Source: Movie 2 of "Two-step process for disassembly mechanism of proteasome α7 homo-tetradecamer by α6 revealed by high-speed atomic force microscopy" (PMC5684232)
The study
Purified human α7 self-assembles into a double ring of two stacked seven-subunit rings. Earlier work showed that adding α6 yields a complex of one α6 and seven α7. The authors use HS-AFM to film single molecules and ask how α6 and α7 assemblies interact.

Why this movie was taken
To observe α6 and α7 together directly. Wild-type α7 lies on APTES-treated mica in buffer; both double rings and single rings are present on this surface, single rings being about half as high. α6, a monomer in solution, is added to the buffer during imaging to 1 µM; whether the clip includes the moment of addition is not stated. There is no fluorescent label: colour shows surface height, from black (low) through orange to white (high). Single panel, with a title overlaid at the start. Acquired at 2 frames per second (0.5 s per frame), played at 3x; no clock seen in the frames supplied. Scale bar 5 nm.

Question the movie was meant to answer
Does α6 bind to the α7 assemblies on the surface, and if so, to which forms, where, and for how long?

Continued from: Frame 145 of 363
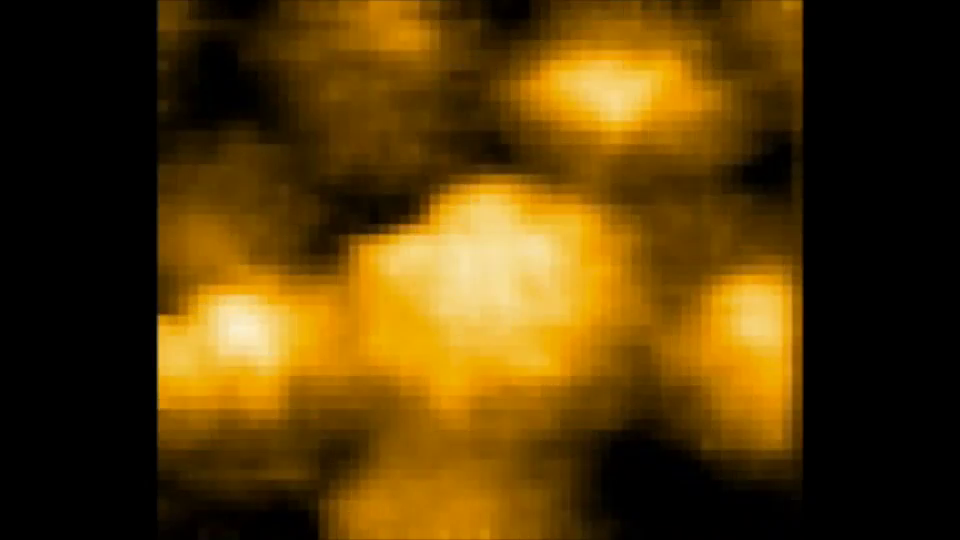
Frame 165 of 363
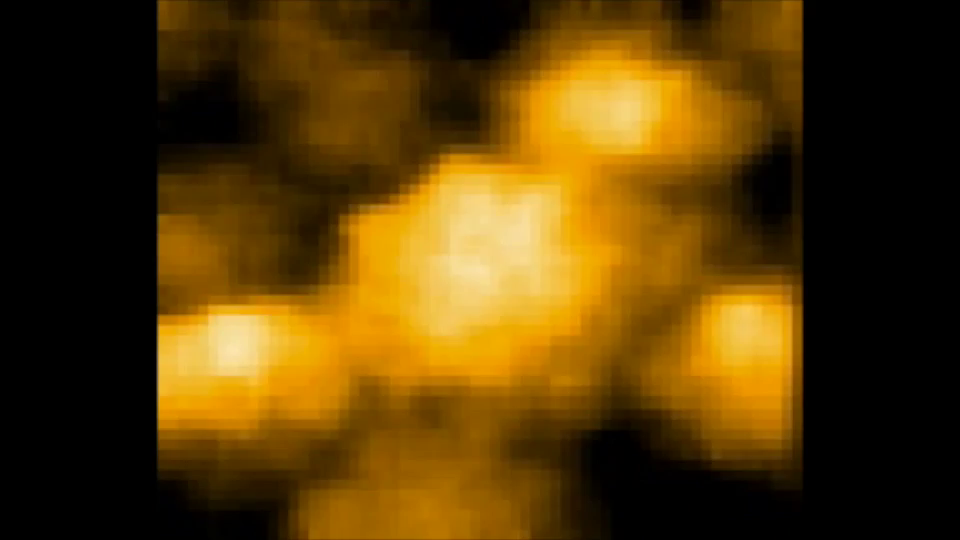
The protein on the single α7 ring, probably α6, remains bound in all four new scans, extending its observed stay to about 8 s. It draws in from its elongated shape to a compact cap about 7 nm wide within one scan and largely keeps that form, with low protein exposed along the side away from the central particle. In the last scan, intermediate-height protein bridges the two. This supports off-centre α6 pivoting on its contact, but the ring itself tilting or tip broadening could also give the bridge.

A second low α7 particle beside this capped ring may have had a brief visitor. The faint rise at its edge in the last scan of the previous interval becomes a broad, taller patch, which ends sharply along the scan lines as if the protein left or was swept off while being imaged. By the next scan the low particle is back at its usual level and stays there, so α7 survived the contact. α6 touching the ring for about 1 s or less would explain this, but a loose fragment dragged by the tip is just as possible.

The central particle stays tall and poreless while its lobes shift, leaving its identity open.

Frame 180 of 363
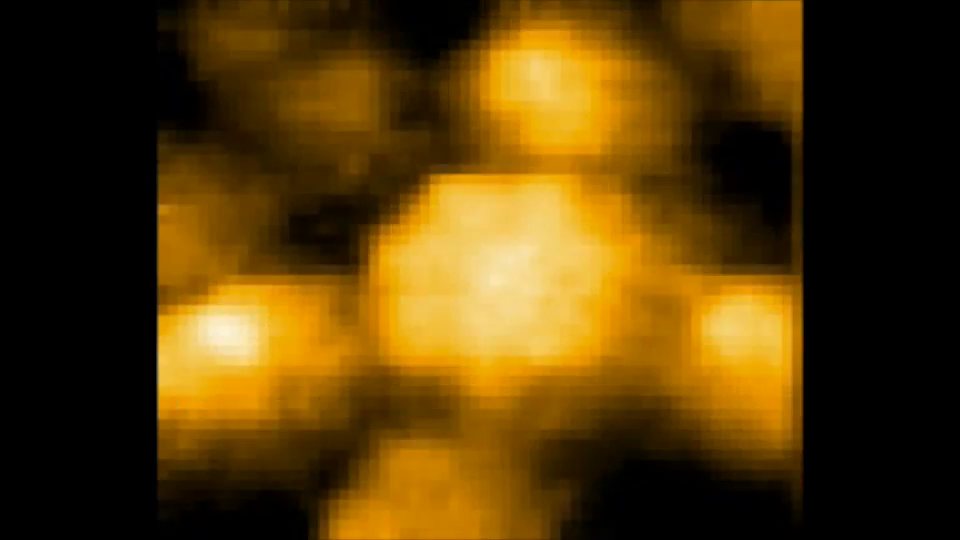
The protein on the single α7 ring, probably α6, changes position without leaving. It is present in all three new scans, which takes its observed stay to about 9.5 s. In the first scan it jumps roughly 2 to 3 nm and becomes two-lobed. It then rounds into a compact cap 5 to 6 nm wide, closer to what one α subunit would give after tip broadening. The neighbours' peaks move much less, so field drift cannot explain the shift. Low protein lies exposed beside the cap, probably the ring beneath, which suggests α6 pivots or slides on its contact.

The bridge to the central particle narrows and then drops to a low gap, so it was a passing contact or tip broadening and not a stable link.

The central particle loses its lobes as its high top widens into an even, roughly ring-sized plateau about 10 nm across. A tilted assembly settling flatter would do this, as might better tip tracking. It still shows no pore and no distinct single-subunit cap. That mildly favours a double ring, but a capped single ring is not excluded.

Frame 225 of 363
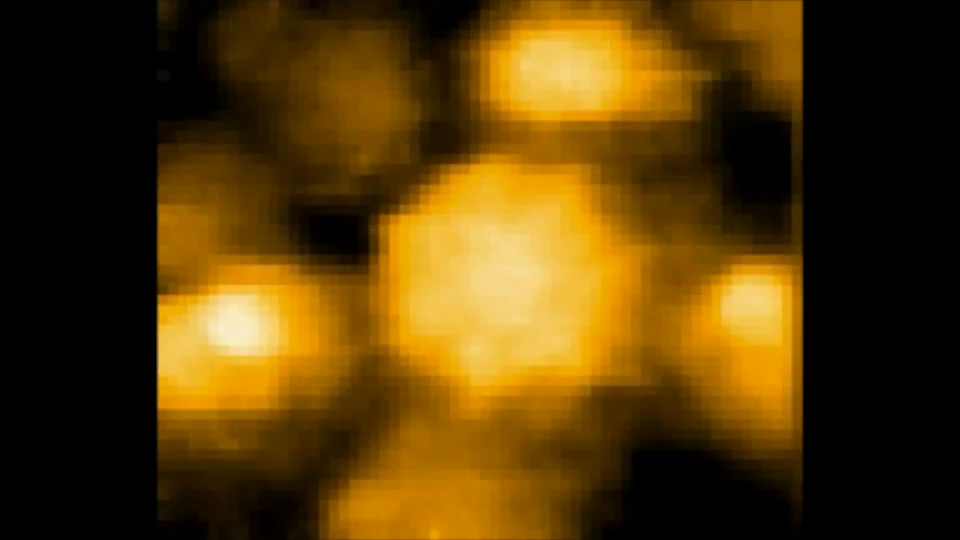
The protein on the single α7 ring, probably α6, stays bound while it wanders across the ring. It is present in every scan sampled from about nine new ones, taking its observed stay to roughly 14 s, though a departure between samples could be missed. For the first couple of seconds it holds its place as an oblique cap. It then moves about 3 nm sideways within roughly 1.5 s, covering low protein that had been exposed beside it, and becomes compact. By the last scan it has partly returned and is elongated, cut off straight along the scan lines on the side facing the central particle, as if it moved while being scanned.

The neighbours' peaks shift much less, so α6 pivoting or hopping between nearby contacts on the ring fits better than field drift. The ring tilting, or the tip nudging α6, remains possible.

The central particle keeps its broad, poreless, ring-sized plateau with only edge changes. This still favours a double ring without proving it, and no similar mobile cap appears on it.

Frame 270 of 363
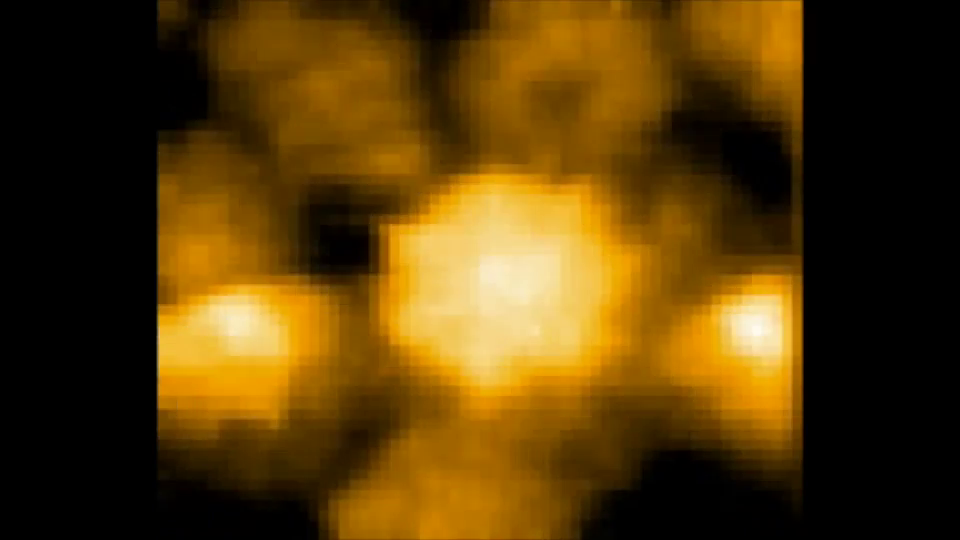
The protein on the single α7 ring, almost certainly α6, has let go and left the ring intact. Its cap is still tall in the scan about 1 s earlier. The scan after that catches only a lower crescent, cut off along a scan line with the pore already showing beside it, so α6 probably shifted or left while that image was being taken. Now the site has dropped to the low level, and a ring roughly 10 nm across with a shallow central pore is fully exposed. A cap was there in every scan from its arrival, so α6 stayed about 18 s. One binding and one release set only a rough dwell time.

Before leaving, α6 kept moving: it leaned toward the central particle, drew back, became streaky as if shifting under the tip, then compacted again. The uncovered pore lies within about 1 to 2 nm of the cap's usual position, so α6 probably sat over or near the pore, held by a few weak contacts. The tip may have hastened its release.

The central particle stays tall and poreless, still favouring a double ring. It looks slightly higher in the last two scans, as do a neighbour and a low particle. The images appear to be levelled on their average height, so losing the tall cap would lift everything else; I do not read this as α6 transferring there.

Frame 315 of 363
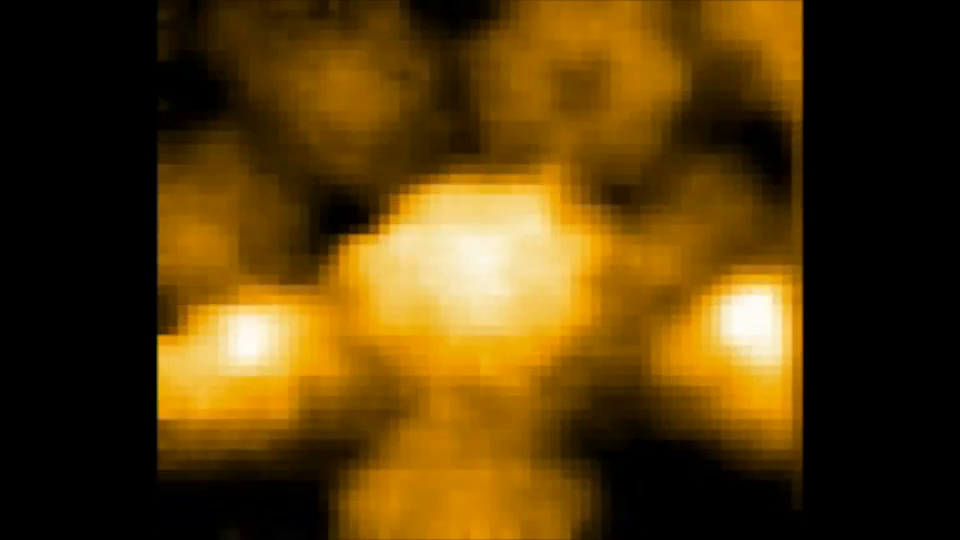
The vacated α7 ring is probably being sampled again by α6, but only briefly. Twice in these roughly 4.5 s a bump about 4 to 5 nm wide rises over the pore, standing above the rim, and each time the pore is open in the sampled scans on either side, so neither visit lasts more than about 1.5 s. Both bumps are lower than the earlier cap, perhaps because α6 sat deeper in the pore or was moving under the tip. Between them, a streak a few scan lines long crosses the ring's edge, as a protein touching or being swept past might leave.

The return to the same spot supports a preferred site at or near the pore, and the ring survives each visit, ending with its clearest pore yet. The 18 s stay is therefore not typical on its own; dwell times vary widely. A loose fragment jostled by the tip could mimic these visits.

The central particle stays tall and poreless. It loses height along one side, recovers, then loses some again, suggesting rocking or variable tip contact.

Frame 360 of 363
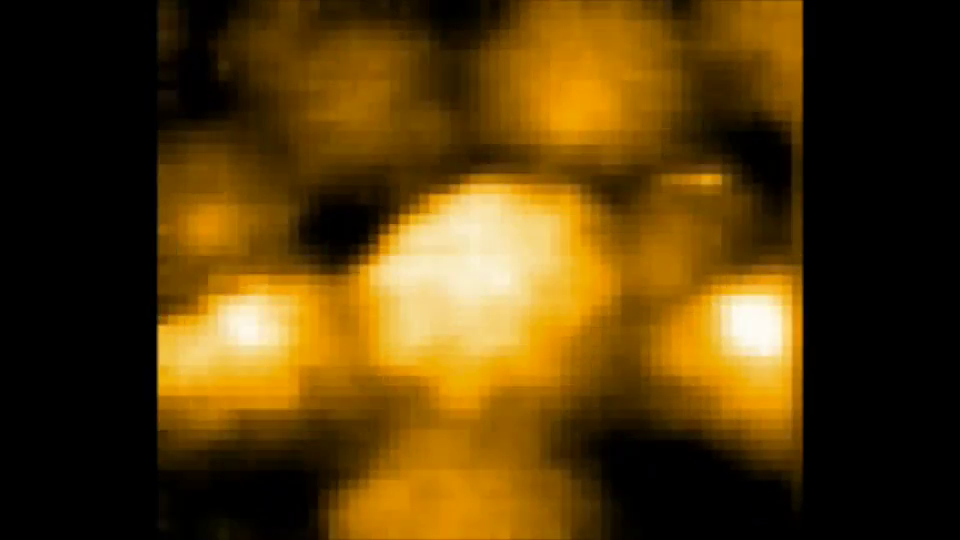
The single α7 ring is occupied again, probably by α6, and this visit lasts longer than the last two. The pore that was open at the start gains a raised bump about 3 to 5 nm wide in the next scan, and the bump is there in all nine scans since, so the stay is at least 4 s and is not over. My last note's impression of only brief sampling no longer holds.

The bump stays close to the pore after allowing for field drift, but is cut square and streaky in one scan, suggesting slight movement. It rises only about half as far above the rim as the 18 s cap did and is narrower, so α6 may sit deeper in the pore or in another orientation; other material lodged there remains possible. In other work on this system, α6 is described as ending up in the central pore of the single α7 ring [PMC6539845], which fits a low, centred bump better than a tall, wandering cap.

The central particle stays tall, ring-sized and poreless as its angular outline changes, and gains no comparable lasting cap. This fits reversible α6 binding to the single ring's central pore and not to an exposed face of the double ring, though it rests on few unlabelled particles.

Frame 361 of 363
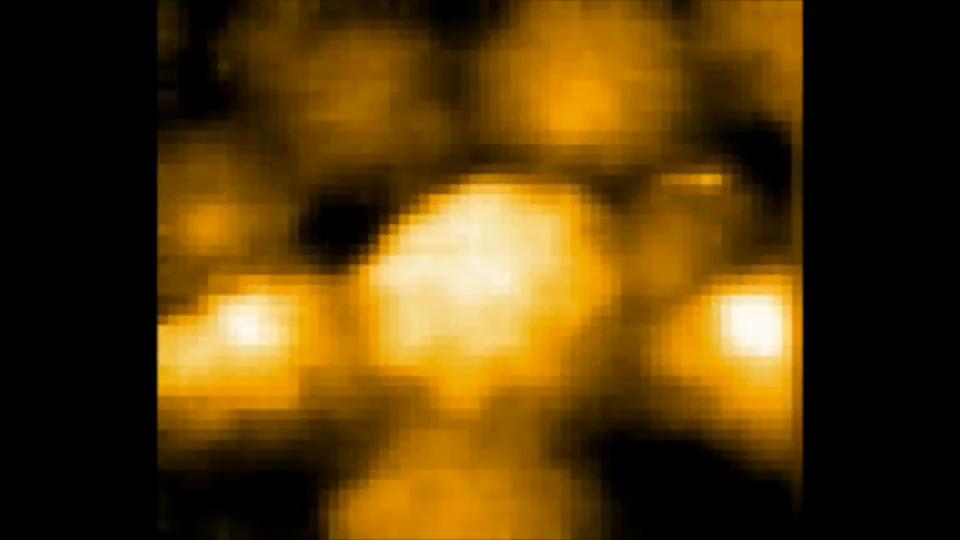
The α7 assemblies and the probable α6 show no binding, release or movement here. The raised bump over the single ring's pore, the tall poreless central particle and the peaks on its two neighbours all keep the same height pattern. Even the short streak beside the central particle, which a moving protein would be unlikely to repeat exactly, is unchanged. This is therefore the same scan still held on screen, and the current visit stays at about 4 s or more, its end unseen.

With new scans arriving every five movie frames, this is probably the final scan, so the remaining frames would not show that α6 stayed longer. The evidence still favours reversible binding near the single ring's pore, with one visit of about 18 s, two short ones and one cut off, too few to give a lifetime.

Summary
Seven α7 subunits close into a ring, and two rings can stack through the faces that would meet β subunits in the proteasome. α6 stays monomeric and must find a face of α7 it can grip. The opening image is held to about frame 60, then dissolves into the recording until frame 90. Each 0.5 s scan lasts five movie frames, so the clip samples roughly 30 s.

A low α7 ring, probably single, shows an open pore for about 2 s. At frame 85 a tall cap, probably α6, lands on it and is there in every scan for about 18 s. The cap shifts by 2 to 3 nm and changes shape, suggesting a loose contact. It leaves around frame 265, and by frame 270 the whole ring with its pore is back. Two lower bumps visit the pore over the next 4.5 s, each for no more than about 1.5 s. A third, seen for at least 4 s, is still there at the end. A second low particle is touched by something tall for about 1 s (frames 145 to 154), possibly another α6.

The tall central particle, probably a double ring, never shows a pore or a comparable cap.

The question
Partly answered. A protein that is probably α6 binds reversibly to the low α7 ring, at or near its central pore. Frame 84 shows the open pore, frames 85 to 264 the occupied ring, frame 270 the vacated ring, and frames 275 to 361 the return visits. Visits last from about 1.5 s or less to about 18 s, but four visits, one cut off, cannot give a lifetime.

No comparable binding is seen on the probable double ring, which favours the single ring as α6's partner. Other work agrees that α6 ends up in the single ring's central pore [PMC6539845]. Here it rests mainly on one well-framed particle of each kind, without a label, height scale or α6-free control, and tip-moved fragments remain possible. The images appear to be levelled scan by scan, so small overall changes in height should not be read as binding.

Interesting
First, α6 seems to move while bound, shifting 2 to 3 nm while neighbours' peaks barely move (frames 165 to 225). It may hop between equivalent α7 contacts around the ring. Confidence is moderate, because the tip could push it. Varying the tapping force, or mutating candidate contacts, would test this.

Second, there may be two bound states: a tall, wandering cap for about 18 s, then narrower bumps that rise about half as far above the rim and stay centred. α6 might first sit on the rim and later deeper in the pore. In the study's wider-field movies, taller off-centre caps appear on some rings soon after α6 is added, and small central bumps are common 20 min later, which makes two states plausible. Confidence is low to moderate, with so few visits here. Pooled heights and dwell times from many rings, or cryo-EM of the complex, would show whether two classes exist.

Third, α6 neither visibly breaks the ring it visits nor opens the probable double ring within 30 s. Other work describes α6 first cracking the interface between stacked rings [PMC6539845], a site hidden from the tip if the double ring stands upright as it seems to here. The low rings need not be α6's work, since a companion movie shows a double ring splitting as it settles on this kind of surface. Confidence is moderate. Imaging double rings lying on their side, with and without α6, would test whether the cleft is where α6 acts.

